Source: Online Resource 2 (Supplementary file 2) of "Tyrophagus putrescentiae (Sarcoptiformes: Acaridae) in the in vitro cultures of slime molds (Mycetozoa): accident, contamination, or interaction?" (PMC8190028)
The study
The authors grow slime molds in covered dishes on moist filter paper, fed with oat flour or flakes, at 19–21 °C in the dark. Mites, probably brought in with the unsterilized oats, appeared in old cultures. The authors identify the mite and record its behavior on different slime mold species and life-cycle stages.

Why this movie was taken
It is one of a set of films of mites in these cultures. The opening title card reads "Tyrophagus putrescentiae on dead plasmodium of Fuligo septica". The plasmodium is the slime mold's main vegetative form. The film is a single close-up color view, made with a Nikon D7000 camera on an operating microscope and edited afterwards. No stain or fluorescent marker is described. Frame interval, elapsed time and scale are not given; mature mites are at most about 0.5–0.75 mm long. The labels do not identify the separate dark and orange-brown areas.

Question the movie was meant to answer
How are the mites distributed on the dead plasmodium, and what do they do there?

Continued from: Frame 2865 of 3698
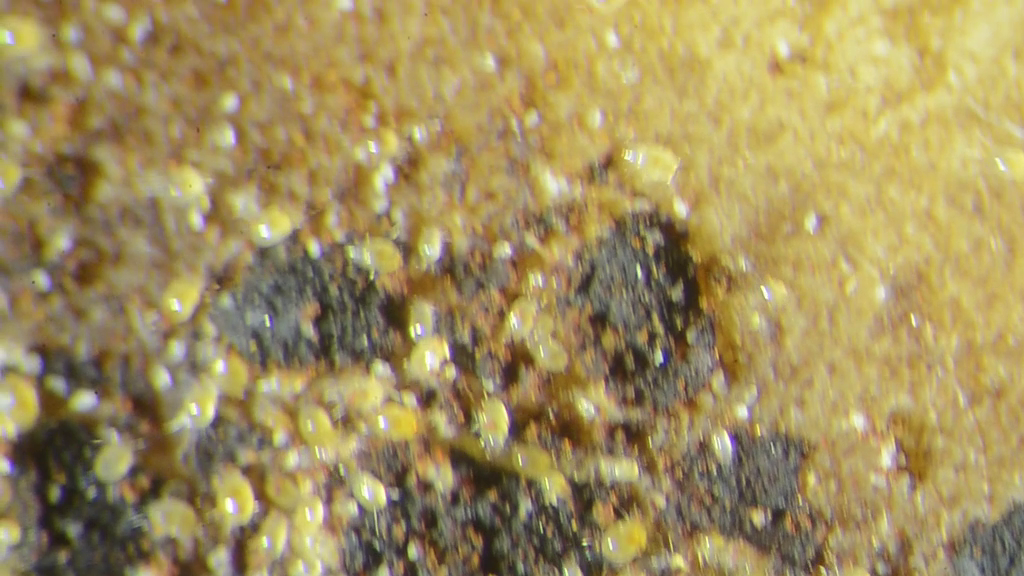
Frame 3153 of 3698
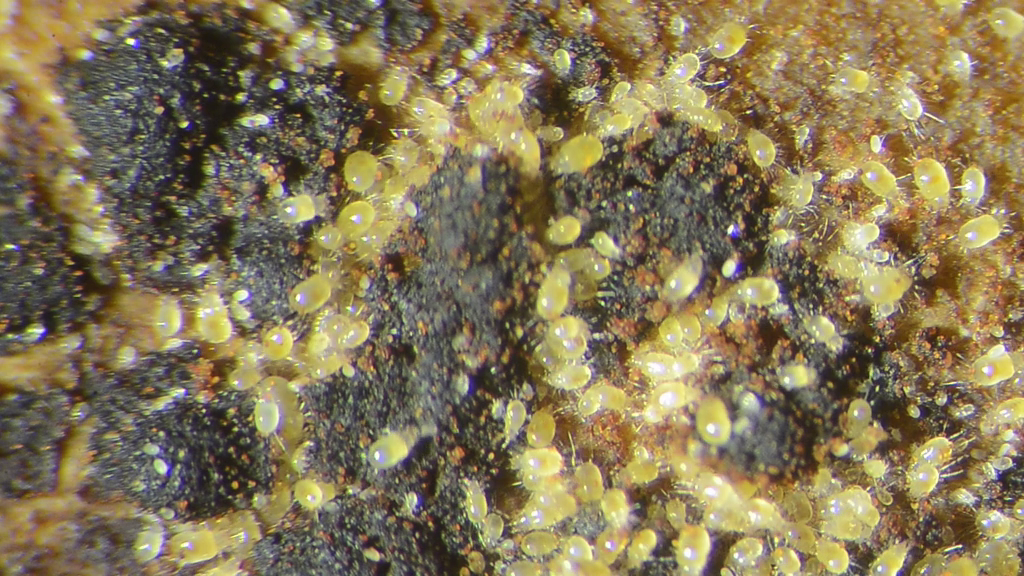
The colony thins gradually from a crowded core onto the amber sheet. The view travels back along the frontier into the crowd, so the rise in numbers is a change of place, not recruitment. Between the core and the open sheet, scattered mites, white ovals and a few empty-looking pale bodies lie on finely granular residue. My description of the sheet as continuous or intact therefore needs correcting near the frontier: crumbling has already reached it. Feeding, droppings and microbial decay could all have contributed.

In the core, mites line the orange-brown seams and rims around the dark plates. Once the view is nearly steady, a pair on one rim keeps its place while those just below shift and overlap differently, and a large mite stands on a dark plate nearby. The chain thus outlasts its members' exact arrangement, again suggesting that seams hold passing mites. Paired white ovals on the plates fit eggs; feeding remains unseen.

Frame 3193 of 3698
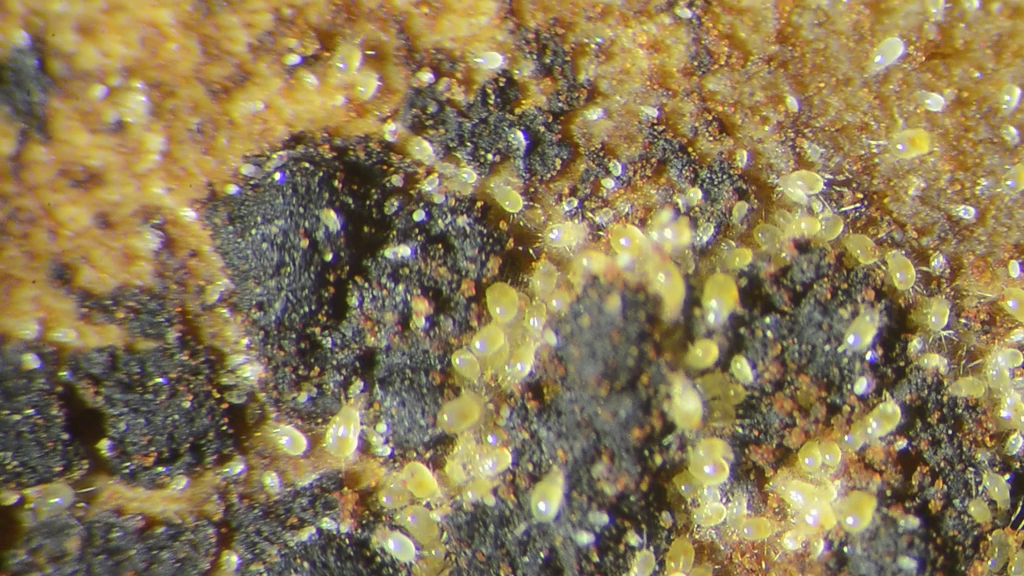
The dense seam chains hold resident mites while single animals patrol the plates beside them. One mite on the central dark plate swings its narrow front from pointing diagonally to pointing along the plate, then walks steadily past the neighbouring chain for nearly two body lengths. Meanwhile several chain members keep almost the same spacing, and a large mite at the plate's upper rim pivots without leaving. Such staying and turning would suit grazing or contact with neighbours, but mouthparts remain hidden.

The view also slides toward lumpy amber residue and outlying dark plates, so the sparser crowd there is not dispersal. Orange-brown seams between those plates hold few mites and scattered white ovals, probably eggs or resting young. I gave seams too much weight as the factor holding mites: these look alike yet are nearly vacant. Food quality, moisture or pheromones from mites already present probably decides which seams fill, though the empty ones may simply be exhausted or not yet colonized.

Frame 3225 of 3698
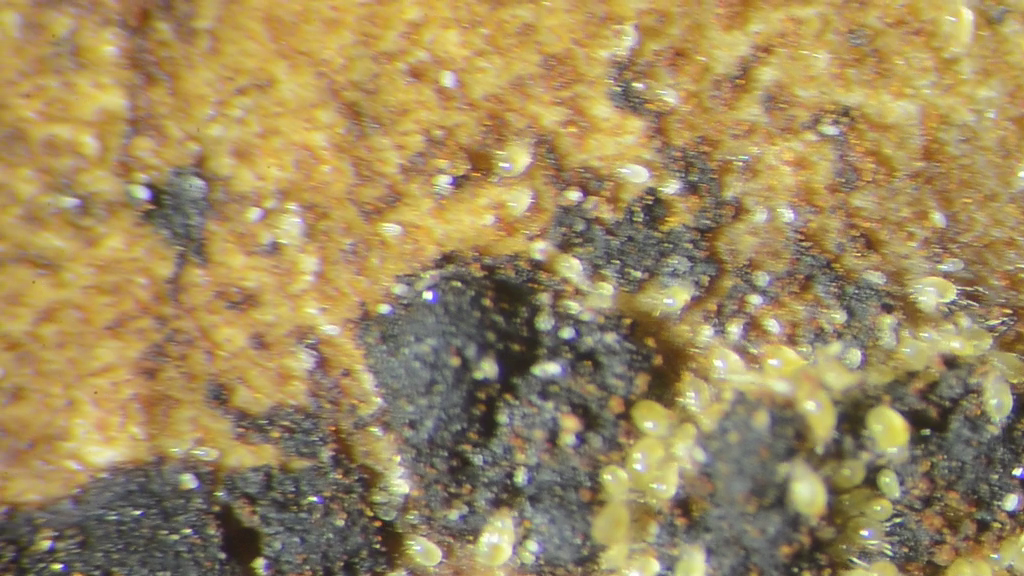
The mites' steady core and its roaming members separate clearly here. Several animals in the chain beside the large dark hollow keep nearly the same spacing throughout, while three large mites on the neighbouring dark plates turn and advance a little. One edges from a rim onto the raised plate, another swings round and creeps less than a body length at the upper rim, and the patroller described earlier shifts its heading and moves only slowly on. Individual mites probably alternate between stopping and walking, with crowding building up where stops last longer.

Outside the chains, a mite walks about a body length across crumbling amber residue. Its strong orange patch travels with it, so this is not residue seen through the body; gut contents are likely, though feeding remains unseen. Two much smaller, whitish bodies near it also shift, one in the same direction and one the opposite way, and fine legs or setae project from them. They are probably young mites, so not every small white oval on this residue is an egg; others close by stay fixed and still could be.

The view then slides onto lumpy amber residue, blurring fine posture. The few mites there reflect location, not dispersal.

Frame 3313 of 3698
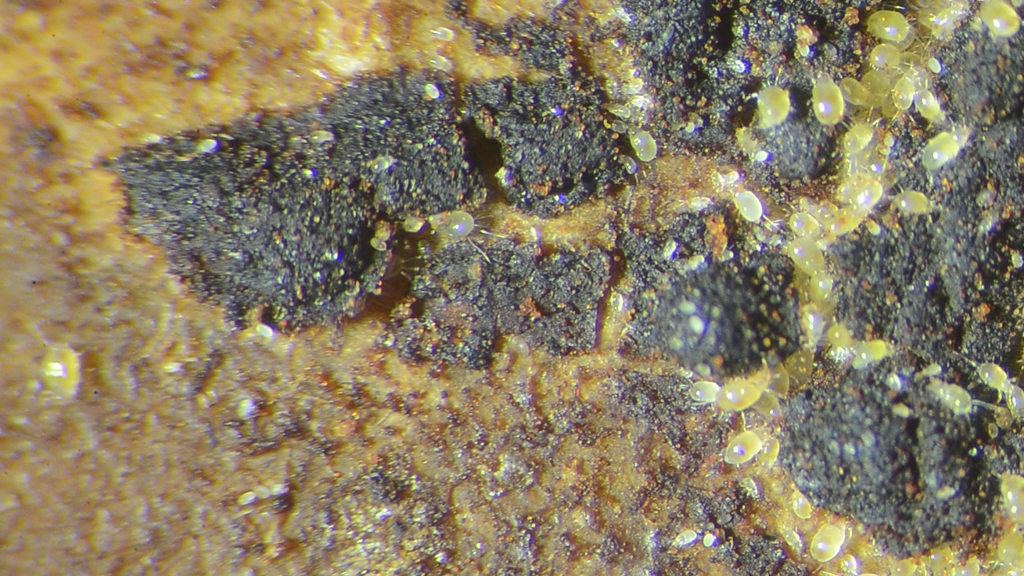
The seams between the outer plates of dead plasmodium hold solitary, mostly stationary mites, whereas the inner seams carry the crowd. The view slides along the frontier, so the chains coming into sight are not gathering. Once it steadies and sharpens, one mite at a plate corner keeps its place and only tilts its body, and another in the seam just below creeps no more than a fraction of a body length. These outer seams are therefore not as vacant as I described: single mites can stop there too. That favours attraction between mites, or richer food inside, over an edge alone as the reason chains build up.

Beyond the plates, a lone large mite walks about one and a half body lengths across crumbling residue, past the tip of the outermost plate. The orange patch in its body travels with it, again suggesting gut contents. Small white ovals lie in twos and threes nearby, probably eggs, which would extend breeding past the crowd. Feeding remains unseen.

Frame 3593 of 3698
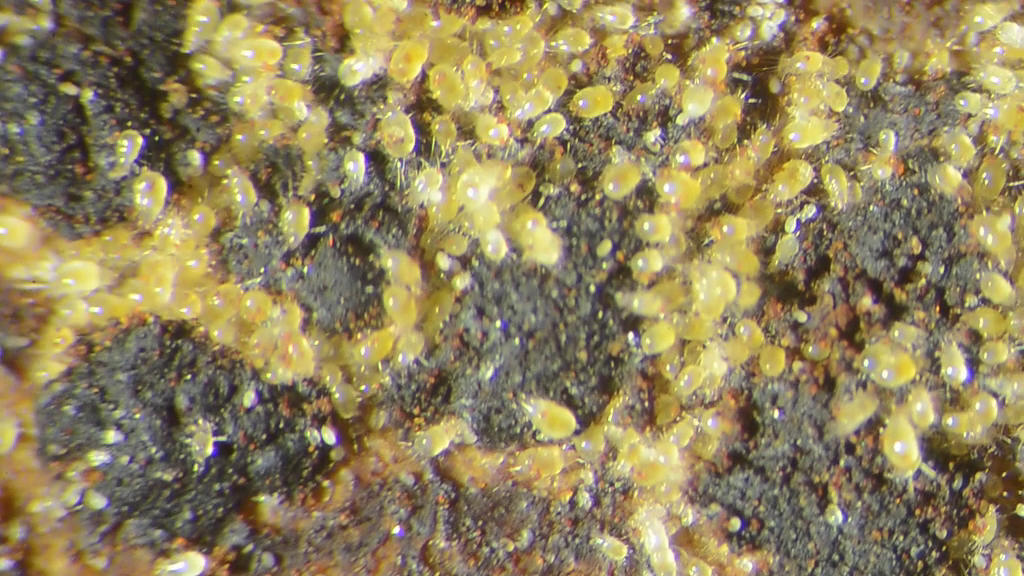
The colony's distribution follows a gradient: single mites in the outer seams, chains around the inner plates, then a core so full that bodies overlap across broad patches. The view slides along the frontier and back into this core, so the rising density is a change of place, not recruitment. Here mites also spill from the seams onto dark granular ground, so seam and plate separate occupied from empty ground less cleanly than I described. Crowding probably pushes animals onto poorer ground, or mutual attraction outweighs the substrate.

Behaviour at the core's edge supports stopping with turning. What seems to be the same large mite holds one spot on a plate's lower rim while its narrow front swings from pointing outward to pointing along the rim; it then steps more than half a body length up onto the plate, so the stop was brief. Farther out, a pale mite beside a rounded knob of residue keeps its place. Grazing or sampling the surface could explain the pivot, but feeding remains unseen. Small, pale, empty-looking bodies among the crowd may be shed skins, consistent with growth in place.

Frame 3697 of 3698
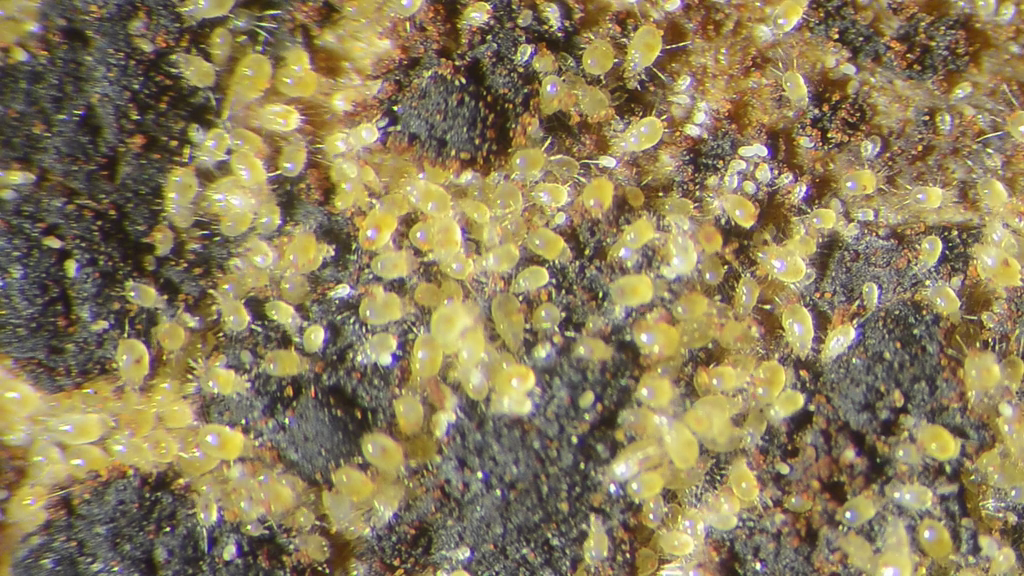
The colony ends the film as it was throughout: a persistent crowd whose members keep rearranging. After the view slides a little deeper into the core and steadies, the broad chain above the large dark plate keeps its place. Along its border a large mite stays put, a smaller neighbour pivots, and adjacent animals shuffle past one another. The mite that pivoted on a plate's lower rim now walks over the plate, swings round in an arc of about three body lengths and heads out of view, direct evidence that one animal alternates stopping and walking.

Beside the crowd lies a tight clump of glossy white ovals, each about a third of a large mite's length. Several stay fixed and are probably eggs, laid close together near the core. Whitish bodies hardly larger than these ovals, some with legs, move among them, and at least one walks out from the clump. They are probably larvae, the six-legged stage that follows the egg in this species (PMC11205905), though no hatching is visible. Eggs beside walking young are the film's best sign of breeding on the residue.

Overall, mites gather on broken residue, probably through a mix of food, humidity and mutual attraction. Orange gut-like patches suggest that they eat it or its microbes, but no bite was ever visible.

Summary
A dead *Fuligo septica* plasmodium no longer streams or renews its slime, so it becomes a decaying residue where *Tyrophagus putrescentiae* lives, moves and probably breeds. Times are frame numbers because the interval is unknown. Cuts, pans and changes of magnification mean that differences in density reflect place and view, not growth.

Mites were already clustered on broken residue at the start (169–185), then shuffled, pivoted and climbed over one another (by 633). They sheltered among strand-like remains, perhaps old veins (by 1137), and used a lattice edge as path and resting place (1521). At another site, walkers crossed glossy residue without sticking, and one climbed onto the residue from bare pale ground (1529–1769).

From 1793, mites of several sizes filled a wide, crumbly bed in chains around dark plates. These chains persisted while members turned, shifted and changed neighbours (1801–2241). Density thinned toward amber residue (2457–3313) and rose again in the core (3593–3697). One mite apparently pivoted in place, then walked off across a plate (3593–3697), a behaviour that could maintain crowds despite turnover.

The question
The movie answers it partly. Distribution is clear: mites are strongly clumped, crowding broken residue, seams and plate rims, with scattered animals on amber residue and dark plates (1801, 3193, 3697). Sparse areas are reachable, since mites crossed them (1769, 2457, 2865, 3225). What they do is only partly shown. Walking, turning, contact and staying in place are visible (633, 2241, 3193–3697). Fixed white ovals beside egg-sized walking young suggest breeding (3697). Feeding is inferred from a dark mass in the rear of one mite (1521) and orange patches that travel inside walkers (3225, 3313); no bite is visible. The movie cannot show whether food, moisture or attraction causes the clumping, or whether mites killed the plasmodium.

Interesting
First, similar-looking seams held chains in the core but few mites farther out (3193, 3313). Mutual attraction, perhaps through pheromones, or richer food could explain this. In the same paper's film of control cultures without slime molds, mites also bunch along the dish wall, so residue is not required for clumping. I am sure of the pattern at this site, but not of its cause. Offer matched residue pieces with and without extract from mites, controlling humidity, and track stopping times.

Second, small white ovals lay both scattered beyond the crowd and in a tight clump beside it (3193, 3697), but some whitish bodies of similar size walked and are probably young mites (3225, 3697). Females may vary where they lay, perhaps with crowding or shelter. I am fairly confident that many fixed ovals are eggs, but not that placement is chosen. Follow marked ovals to hatching and map laying by females at different densities.

Third, brown granules rode on turning mites (633), so mites might spread microbes or spores between cultures; this species is known to spread fungal spores on its body and in its faeces (PMC11205905). Transport of granules over short distances is likely; their identity is unknown. Let mites walk from residue onto sterile agar, then culture and sequence what grows, with mite-free controls.

